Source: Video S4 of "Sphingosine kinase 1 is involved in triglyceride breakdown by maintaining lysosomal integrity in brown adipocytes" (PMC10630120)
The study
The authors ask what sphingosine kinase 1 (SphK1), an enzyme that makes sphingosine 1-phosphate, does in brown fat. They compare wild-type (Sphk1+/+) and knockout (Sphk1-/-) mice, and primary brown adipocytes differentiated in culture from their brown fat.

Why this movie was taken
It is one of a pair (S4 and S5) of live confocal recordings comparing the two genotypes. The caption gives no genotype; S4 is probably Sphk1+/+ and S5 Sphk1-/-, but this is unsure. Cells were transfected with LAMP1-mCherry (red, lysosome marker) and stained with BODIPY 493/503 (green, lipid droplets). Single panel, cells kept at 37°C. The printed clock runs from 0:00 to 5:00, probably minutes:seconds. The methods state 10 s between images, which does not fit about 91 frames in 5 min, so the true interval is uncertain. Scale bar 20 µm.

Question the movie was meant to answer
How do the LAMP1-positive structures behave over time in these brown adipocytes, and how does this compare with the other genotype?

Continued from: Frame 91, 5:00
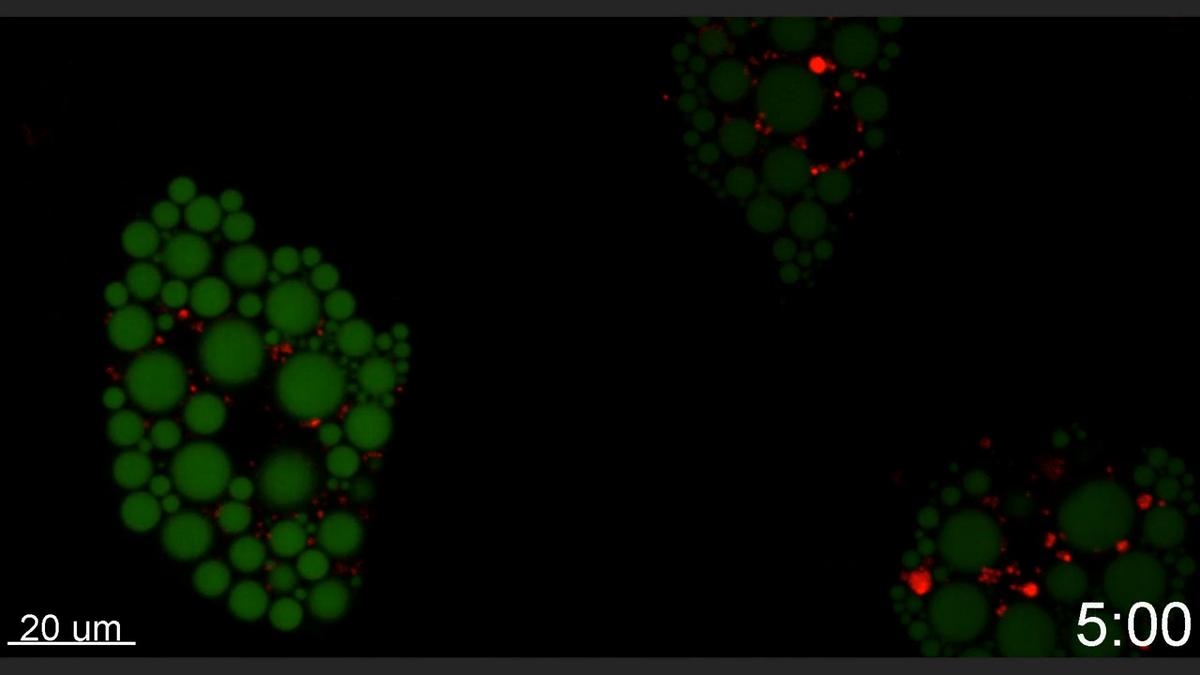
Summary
Multilocular brown adipocytes store triglyceride in droplets, and their LAMP1-positive late endosomes and lysosomes work in the narrow cytoplasm between them. From 0:00 to 5:00 the small organelles reshuffled locally: tracked ones moved about 0.3 µm in 10 s but only about 1 µm in two minutes, with no long directed run or clear net shift toward the nucleus or cell edge. A row about 6 µm long formed along one large droplet beside the fully visible cell's presumed nucleus by 1:00, thinned after 2:30, shortened to a 2 µm spot by 3:50 and brightened in place at the end, suggesting wedging or tethering. In the upper cell, puncta re-spaced around the presumed nucleus.

The bright large LAMP1 bodies held position, while the lower cell's dim one faded until nearly lost. BODIPY faded throughout in all cells, probably by bleaching. Apparent droplet widths narrowed by 2:20, recovered by 3:20 and narrowed again by 5:00 in all three cells together, so focus shifts explain them better than lipolysis. One small droplet ringed by LAMP1 is the exception: it vanished between 3:26 and 4:00.

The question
The movie answers this partly. It shows that small LAMP1 structures are mobile but confined, while large ones stay almost fixed; compare 0:00, 1:20, 2:40, 4:00 and 5:00. The row shows long residence beside a droplet, and the regrouping around the upper cell's presumed nucleus shows local rearrangement. Fusion, lipophagy and motor-driven transport are not demonstrated, because a single plane cannot separate these from overlap and focus changes. LAMP1 does not report acidity or degradation.

The comparison with the partner recording, probably the knockout, gives only a hint. Its small LAMP1 organelles move about as far (roughly 0.4 µm in 20 s and 1 µm in two minutes in both), but fewer are detected, they are dimmer, and none is as large as the 4 to 5 µm bodies here. Transfection level, droplet crowding and imaging settings could each produce that, the genotypes are unconfirmed, the frame interval is uncertain and each movie holds only a few cells, so no effect of SphK1 can be claimed.

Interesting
LAMP1 puncta surround a small, weakly stained droplet in the fully visible cell from about 0:40, and the ring is clearest at 3:20. The droplet's BODIPY then drops to background by 4:00, while adjacent small droplets do not dim relative to a large one, and the puncta close over its place. Lysosomal uptake, cytosolic lipolysis, droplet fusion or exit from the focal plane could each do this. The disappearance is clear, its cause uncertain; z-stacks with an autophagy marker, an acidity probe and a lysosomal acid lipase inhibitor would separate these.

The upper cell's LAMP1 crescent caps a droplet from 0:00 and fades steadily to a thin, patchy line by 5:00; the lower cell's dim body fades even more. Both lose signal faster than LAMP1 in the fully visible cell, so uniform bleaching is a poor explanation. Loosening clusters, shape change or local focus drift could contribute. Confidence in the meaning is low; super-resolution or correlative electron microscopy, and a lumenal dextran, would test it.

The lower part of the fully visible cell draws inward steadily by about 2 µm by 5:00, while the rest of that cell shifts under 1 µm and the other cells barely move. This suggests local deformation or droplet repacking, which could carry lysosomes passively. Confidence is moderate for the displacement and low for the cause; a membrane marker, volumetric tracking and actomyosin or microtubule inhibitors would help.

